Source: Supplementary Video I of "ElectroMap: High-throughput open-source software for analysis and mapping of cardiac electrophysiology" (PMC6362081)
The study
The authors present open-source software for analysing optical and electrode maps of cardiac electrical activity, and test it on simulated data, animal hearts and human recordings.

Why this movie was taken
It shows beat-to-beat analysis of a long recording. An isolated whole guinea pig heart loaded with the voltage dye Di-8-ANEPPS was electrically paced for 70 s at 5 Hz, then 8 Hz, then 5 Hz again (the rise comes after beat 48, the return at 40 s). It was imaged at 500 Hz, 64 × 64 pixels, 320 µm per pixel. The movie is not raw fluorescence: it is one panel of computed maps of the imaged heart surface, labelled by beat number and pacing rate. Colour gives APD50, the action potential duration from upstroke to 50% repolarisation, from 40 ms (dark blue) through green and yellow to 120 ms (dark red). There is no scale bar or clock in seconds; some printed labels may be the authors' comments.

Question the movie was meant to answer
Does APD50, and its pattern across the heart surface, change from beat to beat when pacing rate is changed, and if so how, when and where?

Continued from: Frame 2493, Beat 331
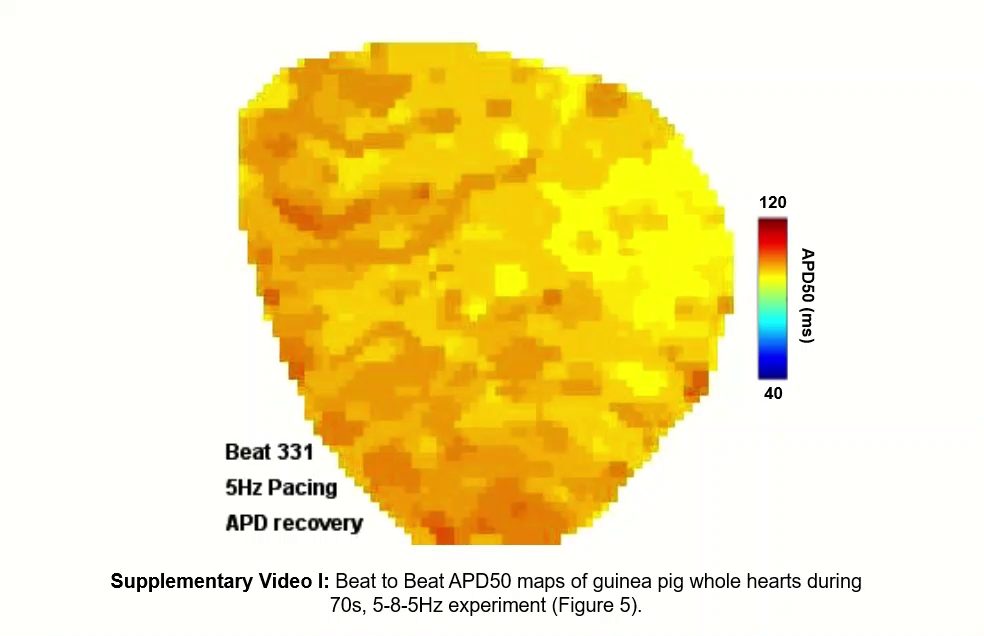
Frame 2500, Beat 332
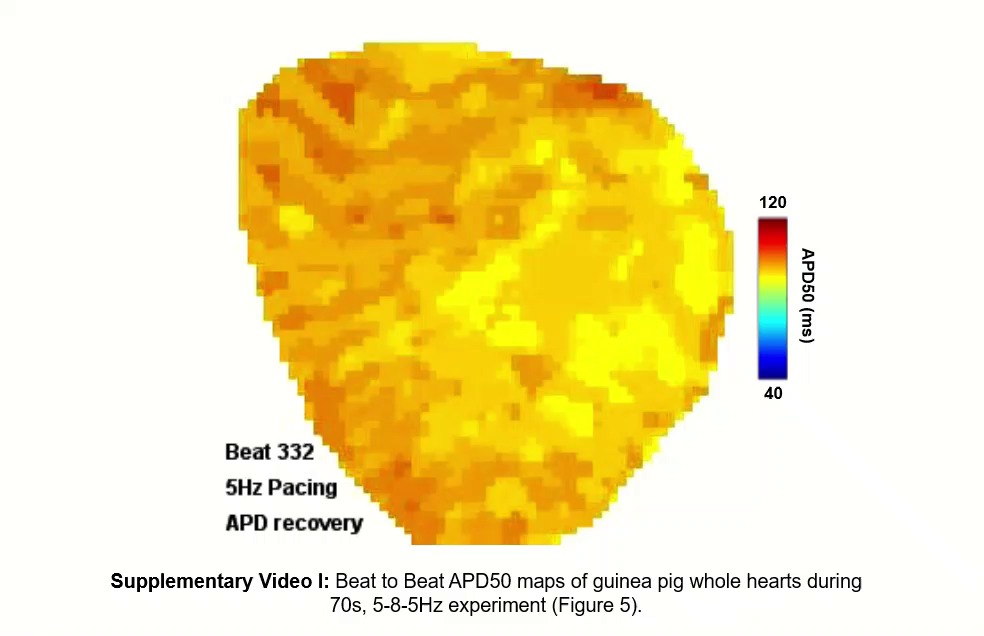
The ventricle makes no clear progress in this single 200 ms cycle; heart-wide APD50 changes by only about 0.1 ms and most myocytes hold about 93-99 ms. The small changes run in opposite directions: the basal side, including the basal end of the first lateral wall, lengthens by roughly 2 ms, while the central myocardium and presumed apex shorten by about 1-2 ms and the rest of the wall hardly moves. A falling sodium load or pump current should lengthen the plateau broadly and hardly change between two beats, so this looks like variation around the slow recovery, not a step in it.

The apex is now patchy and falls back level with the first lateral wall, so its lead at beat 331 was at most slight. The curved bands of slightly longer APD50 on the first lateral wall also shift between beats, so they are unlikely to be fixed tissue differences. They probably arise where the passing activation or repolarisation front crosses successive 2 ms samples.

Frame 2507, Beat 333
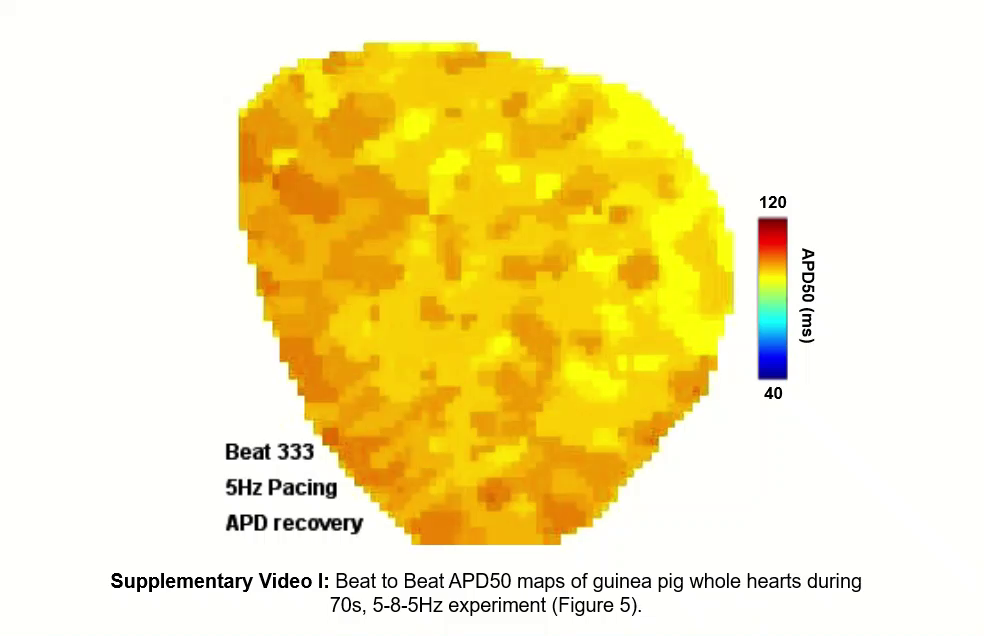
The ventricle holds its partly recovered plateau for another beat. Most myocytes keep an APD50 of about 93-98 ms, and the last beat's regional shifts largely reverse: the basal side shortens by about 2-4 ms, while parts of the central myocardium and presumed apex regain about 2 ms. The basal shoulder's small spot of about 103-106 ms returns to about 92 ms, so it was probably an edge error.

Opposite swings in base and apex could in principle be spatially discordant alternans, but two reversals near the 2 ms sampling step cannot show it. It is also unlikely at 5 Hz, where ample diastole should keep restitution flat. Measurement scatter around the slow recovery fits better.

The curved bands on the first lateral wall break into patches, further evidence against fixed tissue differences. That wall still repolarises later than the opposite margin, by about 4-6 ms, so this broader gradient may reflect real differences in repolarising currents.

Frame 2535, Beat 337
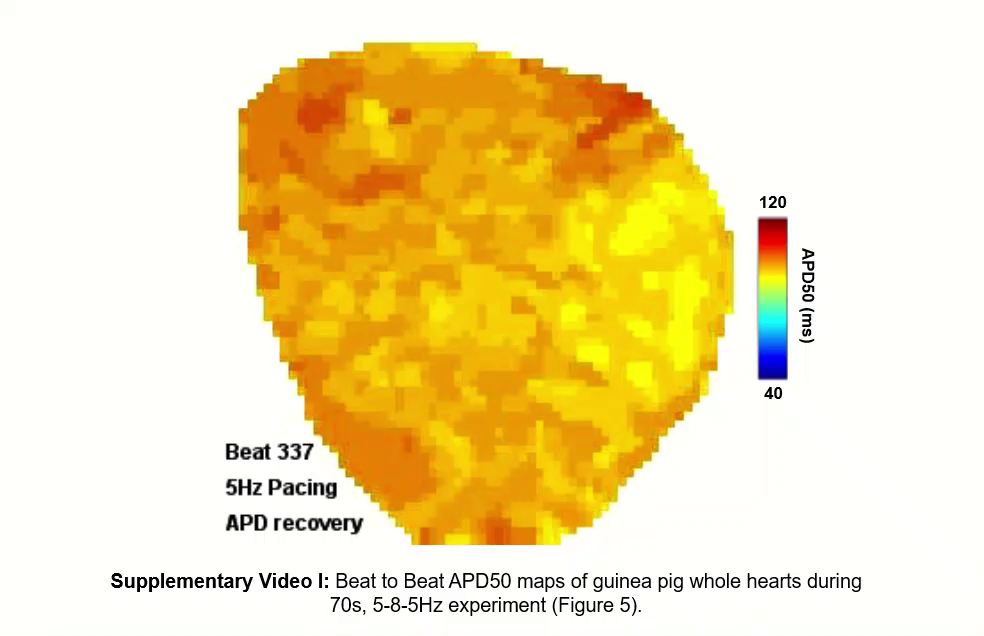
The ventricle reaches its longest plateau since the return to 5 Hz, but not by steady recovery. Myocytes shorten slightly over beats 334 and 335, when much of the surface falls to about 91-95 ms. They then lengthen through beat 336 to roughly 94-99 ms at beat 337.

The order, two declines then two rises, does not fit alternans. Slowly falling sodium or pump current should not reverse within 0.4 s either. The slow trend probably continues beneath a faster fluctuation, perhaps from baseline error, motion or slightly irregular activation.

The presumed base gains most, with both shoulders near 98-105 ms and the one above the lagging side jumping by almost 10 ms, while the lagging margin stays at about 90-95 ms. This uneven jump, strongest near the edge, favours measurement error over ionic recovery. The slow recovery itself is not in doubt: even at the bottom of the dip, beat 335, heart-wide APD50 is about 93 ms, some 3 ms above the first beats after the switch and well beyond the usual half-millisecond scatter of the average.

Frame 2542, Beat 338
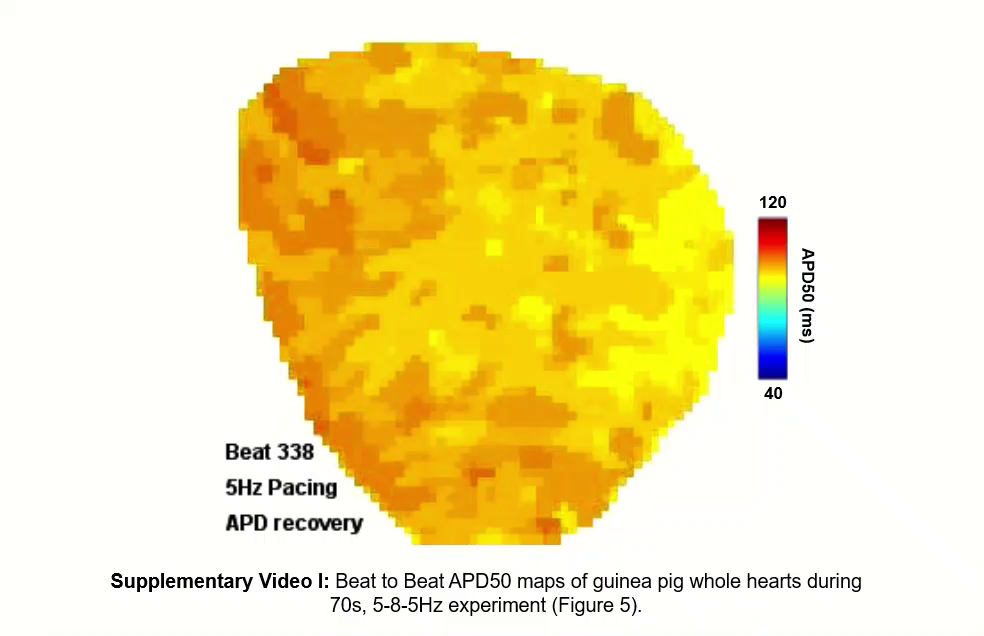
The ventricle does not keep the long plateau of beat 337. One cycle later, heart-wide APD50 falls by about 1.3 ms; myocytes in the centre shorten by about 1-2 ms and those at the base by about 3 ms, to roughly 93-96 ms. The basal shoulder on the lagging side falls furthest, by about 6 ms to 90-98 ms, supporting the view that its jump was mostly measurement error. Sodium load, pump current and cleft potassium should hardly change in 200 ms, and two rises followed by a fall still do not fit alternans.

Most tissue is back in the 93-98 ms range of beats 331-333, still about 5 ms above the first beats after the switch. The slow recovery therefore continues beneath this fluctuation, but beat 337 should not count as a step in it.

The first lateral wall stays at about 96-102 ms and the opposite margin near 90-93 ms. This gradient of about 6 ms outlasts the patchwork and is wider than the 1-2 ms seen just after the switch, so it probably includes a real regional difference in how fast repolarisation recovers.

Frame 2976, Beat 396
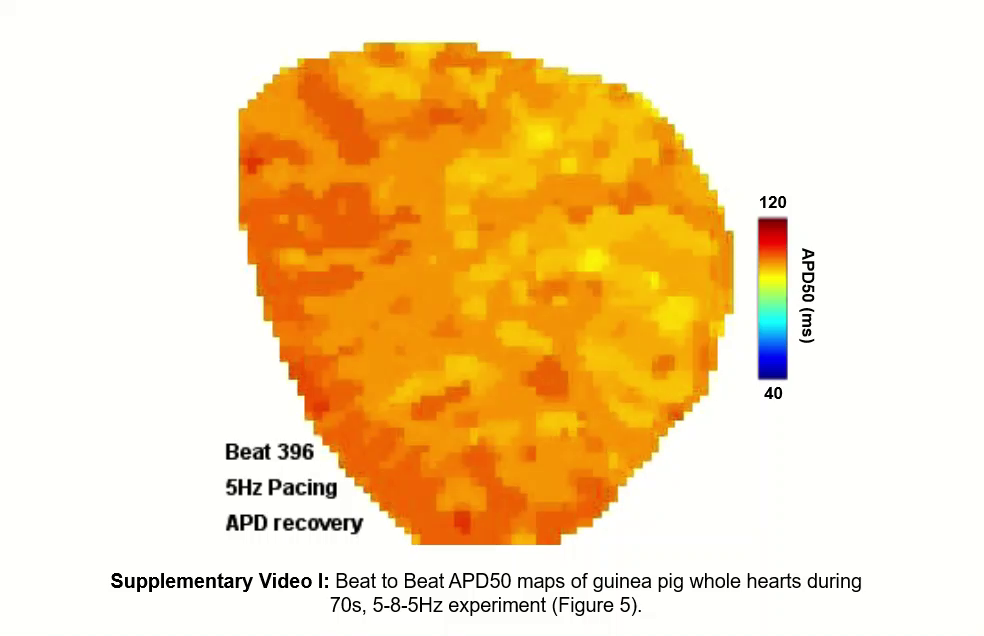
The ventricle continues its slow recovery and has now regained roughly two thirds of what it lacked just after the switch. Over these 58 beats (about 12 s), heart-wide APD50 rises by about 3 ms, from 95 to 98.5 ms, with most myocardium at 95-102 ms; before fast pacing it averaged about 103 ms. The climb is gradual and gently slowing, and single beats such as 368, about 1 ms low, only interrupt it.

With the cycle fixed, this supports slow memory. Pumping out sodium gained at 8 Hz would probably reduce outward pump current and restore calcium handling over such a time, though slow signal drift remains possible.

The lagging margin now lengthens too, from about 91-93 to 95-97 ms, slightly more than the first lateral wall, which reaches 99-103 ms with the presumed apex. Gains are therefore roughly parallel in this stretch, unlike the first 30 beats, when the wall moved well ahead of the margin. Their difference, about 5 ms, is again close to that before fast pacing, so the original repolarisation gradient has been largely restored.

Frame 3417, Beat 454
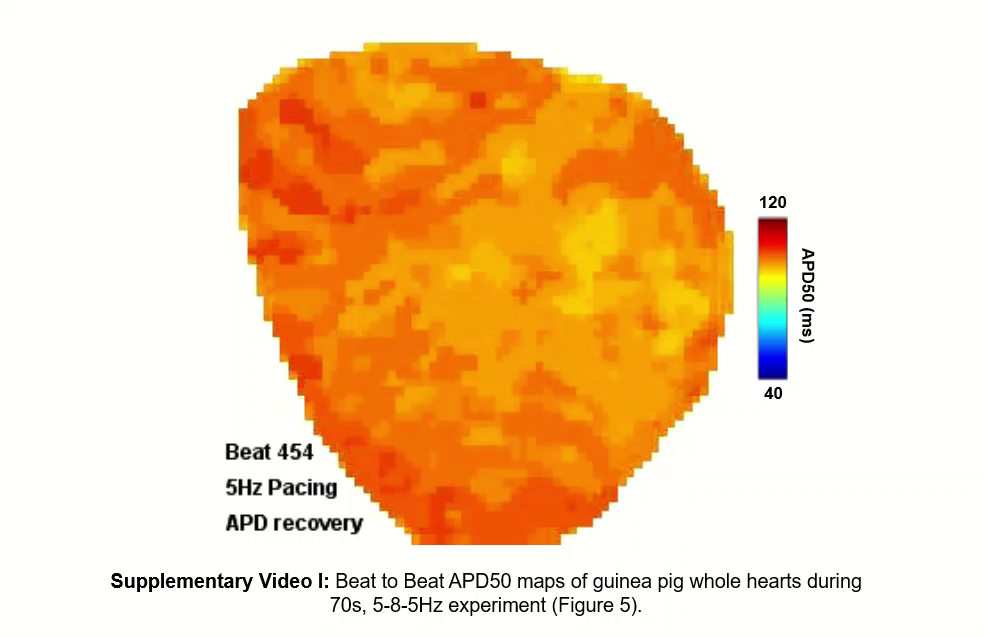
The ventricle's recovery is levelling off before it is complete. Heart-wide APD50 rises only about 2 ms in nearly 12 s, from 98.5 ms to about 100-101 ms, with most myocytes at 97-103 ms at beat 454. Beat 415 stands about 1 ms above the trend and beat 454 slightly below it, so single maps mislead. The whole creep since the switch is close to exponential, with a time constant of about 70 beats (14 s). Such slowing would fit ionic memory fading as intracellular sodium and calcium handling approach their 5 Hz balance.

Nearly all tissue is still 2-4 ms below its own duration before fast pacing, which was steady at about 103 ms. A slower component of memory could account for the remainder; so could drift of the dye signal or the preparation over the minute of recording. The presumed base is closest to its earlier value, the apex and first lateral wall furthest.

The first lateral wall and presumed apex remain longest, at about 101-105 ms, and the opposite side shortest, at about 96-100 ms. This broad gradient survives the rate change; the basal shoulder's prolonged spot at beat 445 does not last and is probably edge error.

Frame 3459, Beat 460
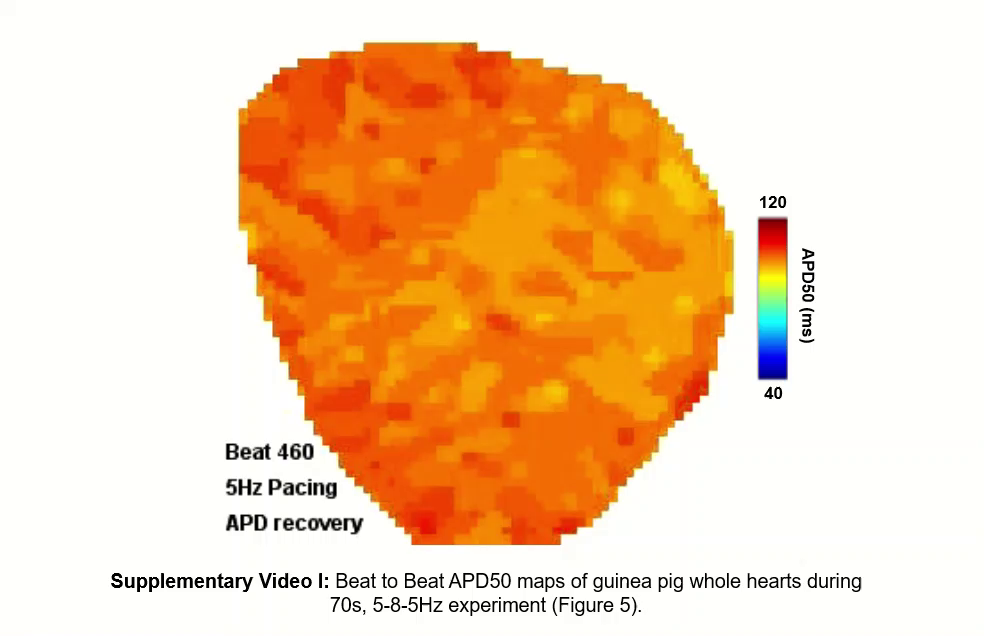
The ventricle holds its almost recovered plateau at 5 Hz, with no clear further lengthening in these six beats (about 1.2 s). Heart-wide APD50 stays between about 100 and 101 ms, most myocytes lie at 97-104 ms, and the small rises and falls of central and basal patches are near one 2 ms sampling step. Beats 456, 458 and 460 are slightly longer than 457 and 459, but beat 454 does not follow that parity, and earlier beats of this 5 Hz period show no consistent long-short order, so alternans has not returned. Ample diastole at 5 Hz should keep restitution flat.

This steadiness fits intracellular sodium and calcium handling nearing their 5 Hz balance, though six beats cannot prove a steady state and the plateau is still about 2-3 ms short of its level before fast pacing.

The first lateral wall still repolarises late, mostly at 100-106 ms, and the opposite side earlier, at about 97-102 ms. The gradient therefore outlasts the rate change and recovery. The basal patches of longer APD50 come and go, as does the short prolonged strip on the opposite lower margin, so neither is a lasting regional change.

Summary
The ventricle is a sheet of myocytes coupled by gap junctions. Each paced action potential lasts until potassium currents overcome the L-type calcium plateau, so its duration depends on recovery during diastole. After two atypical beats, heart-wide APD50 held steady at about 103 ms at 5 Hz (beats 3-48), then rose to 111 ms in one beat (beat 49). At the first mapped 8 Hz beat (beat 50, about 10 s), it fell to 62 ms, rebounded to 95 ms, then fell to 74 ms. This spatially concordant alternans shrank to about 5 ms within ten beats, but continued without exception to beat 302, narrowing to under 2 ms while the average drifted from about 82 to 78 ms.

Return to 5 Hz lengthened APD50 from 77 to 91 ms in one beat (beat 303, about 41 s by beat count). It slipped to 90 ms at beat 304, then crept to 98.5 ms by beat 396 and about 100.5 ms by beat 460, with a time constant near 70 beats (14 s). It ended 2-3 ms short of its starting level. Fast restitution probably sets the jumps, and slower ionic memory the creep.

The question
Yes, APD50 and its pattern change with pacing rate. When: within one beat at each switch, then over many seconds. How: the rise in rate causes whole-surface shortening with damped but persistent alternans; the fall causes one-beat lengthening, no continuing alternans and slow, incomplete recovery. Single maps such as beats 337 and 415 mislead; averages over beats do not.

Where: alternans is in phase over nearly all tissue, but about three times larger at the presumed apex than at the presumed base, and larger on the short-APD lateral side than on the opposite wall. The side-to-side gradient, about 5 ms before, shrinks to about 2 ms at 8 Hz, reopens to about 6 ms within 30 beats as one lateral wall recovers ahead of the other, and ends near 4 ms. Many edge patches are transient. Maps of one heart show timing, not the currents responsible.

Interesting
1. APD50 recovers in two phases, a one-beat jump and a slow creep that is fastest in one lateral wall. The creep could reflect falling intracellular sodium and pump current, the main source of rate dependence in a human ventricular model, although human accommodation takes minutes rather than seconds (PMC3102752). I am sure of the creep, unsure of its cause. Sodium imaging, or partial pump block with ouabain, alongside an unchanged-rate control for dye drift, would test this.

2. Beat 49 lengthens just before the large alternans. A long action potential could have primed the collapse at beat 50 by leaving little diastole. I am sure the map lengthens, not that the cells did: they cannot anticipate an earlier next stimulus, so either a pause came first or the changed timing upset the measurement. Stimulus timestamps, raw traces and switches made with or without a deliberate pause would separate these.

3. Small alternans persists for over 30 s and is regionally unequal. Unequal restitution is one explanation: in guinea pig, right ventricular epicardium has a steeper restitution slope than left (PMC5774816), but these maps do not say which ventricle is which. Calcium cycling could instead drive it. Simultaneous voltage and calcium mapping with contraction blocked and varied pacing sites would test it. The isolated edge collapse at beat 114 is probably motion.

